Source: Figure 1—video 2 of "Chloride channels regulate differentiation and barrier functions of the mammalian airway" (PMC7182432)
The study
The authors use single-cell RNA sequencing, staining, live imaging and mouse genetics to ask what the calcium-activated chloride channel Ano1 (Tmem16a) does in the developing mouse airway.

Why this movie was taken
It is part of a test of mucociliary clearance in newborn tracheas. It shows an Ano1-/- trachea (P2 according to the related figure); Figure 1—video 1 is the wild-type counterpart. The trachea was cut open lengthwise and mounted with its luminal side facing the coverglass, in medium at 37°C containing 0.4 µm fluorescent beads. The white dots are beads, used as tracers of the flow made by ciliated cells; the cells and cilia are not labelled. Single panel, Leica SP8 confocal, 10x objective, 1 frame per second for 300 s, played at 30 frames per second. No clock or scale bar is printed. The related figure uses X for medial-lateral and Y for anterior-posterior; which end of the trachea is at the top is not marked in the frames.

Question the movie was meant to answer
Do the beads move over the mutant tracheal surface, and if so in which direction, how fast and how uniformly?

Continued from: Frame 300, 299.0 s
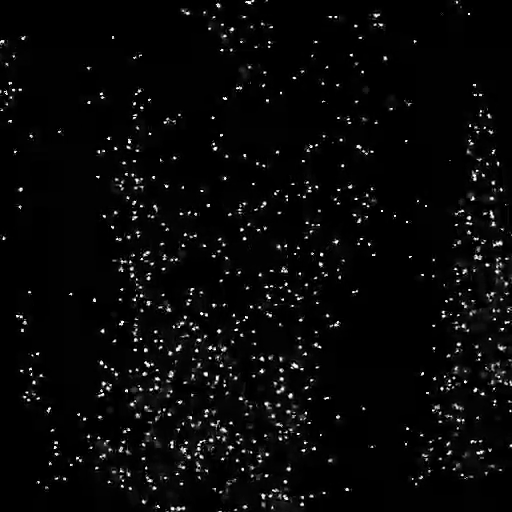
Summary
In a normal trachea, multiciliated cells beat in concert through a thin liquid layer and carry mucus toward the larynx. Ano1 passes chloride, and water follows, so its loss could dry or thicken that layer or alter epithelial development.

The mutant trachea moved its load slowly and continuously for the whole recording. Inside the central band about six in ten beads crept more than 0.5% of the field per half-minute along the tracheal axis, all toward the same end, while margin beads stayed put. The mean pace held near 0.9–1% throughout. In single seconds each bead stayed within about its own width, but the band average still advanced 0.03–0.04%. At about 60 s a small axial drift shared with the side bands ended, and a zone near one end became nearly still; beyond it a minority drifted the opposite way, already hinted at in the first half-minute. By 299 s that end held fewer beads, a bead-free oval had opened, and the far part of the band was denser. Weak or sparse cilia, mucus drag, or slow bulk flow could all produce this creep.

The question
Yes, beads move, mostly one way, slowly and unevenly. If the field is about 1 mm wide, the average is 0.3–0.4 µm/s and the fastest 1–2 µm/s. Nearly every bead could be followed, so a hidden fast stream is unlikely. The wild-type recording is the needed control: its band averages about 1.7–1.9% per half-minute in the first minute but slows to about 0.9% by the end, matching the mutant, while its fastest beads cover about 10% throughout against 3–5% here. The mutant thus lacks the fast stream and the stronger early flow, not all directed transport. Close neighbours differ in speed about as much in both, and both flows start from a nearly still end. This compares one trachea of each genotype; field size and orientation are unmarked, and the cause is not shown. Other excised mouse tracheas carry particles at roughly 40 µm/s (PMC2654158, PMC8008965), so both recordings are slow.

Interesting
1. A bead-free oval opens beside the still zone: its core empties by about 90 s and it keeps widening to the end, as beads leave on both sides. It may be where flow or mucus divides, or tissue pressed against the coverglass. Confidence is high for the emptying, low for the cause. Test: optical sections with labelled mucus, and a repeat with ciliary beating blocked.

2. At about 60 s drift weakens or turns together in the central band, the still zone and the side bands, while some lane beads stay fixed. A passive shift of medium or tissue may have ended, leaving the sustained creep. Confidence is moderate. Test: label cell membranes, and wait longer before recording.

3. Beads jitter about ten times less than free beads in water should, and each tends to keep its own speed, in mutant and wild type alike. Both may ride in or on a viscous layer, so the holding is not evidence of abnormal mutant mucus. Confidence is moderate, because the scale is assumed. Test: stain mucins, film cilia at high speed, then wash or loosen the mucus and repeat.

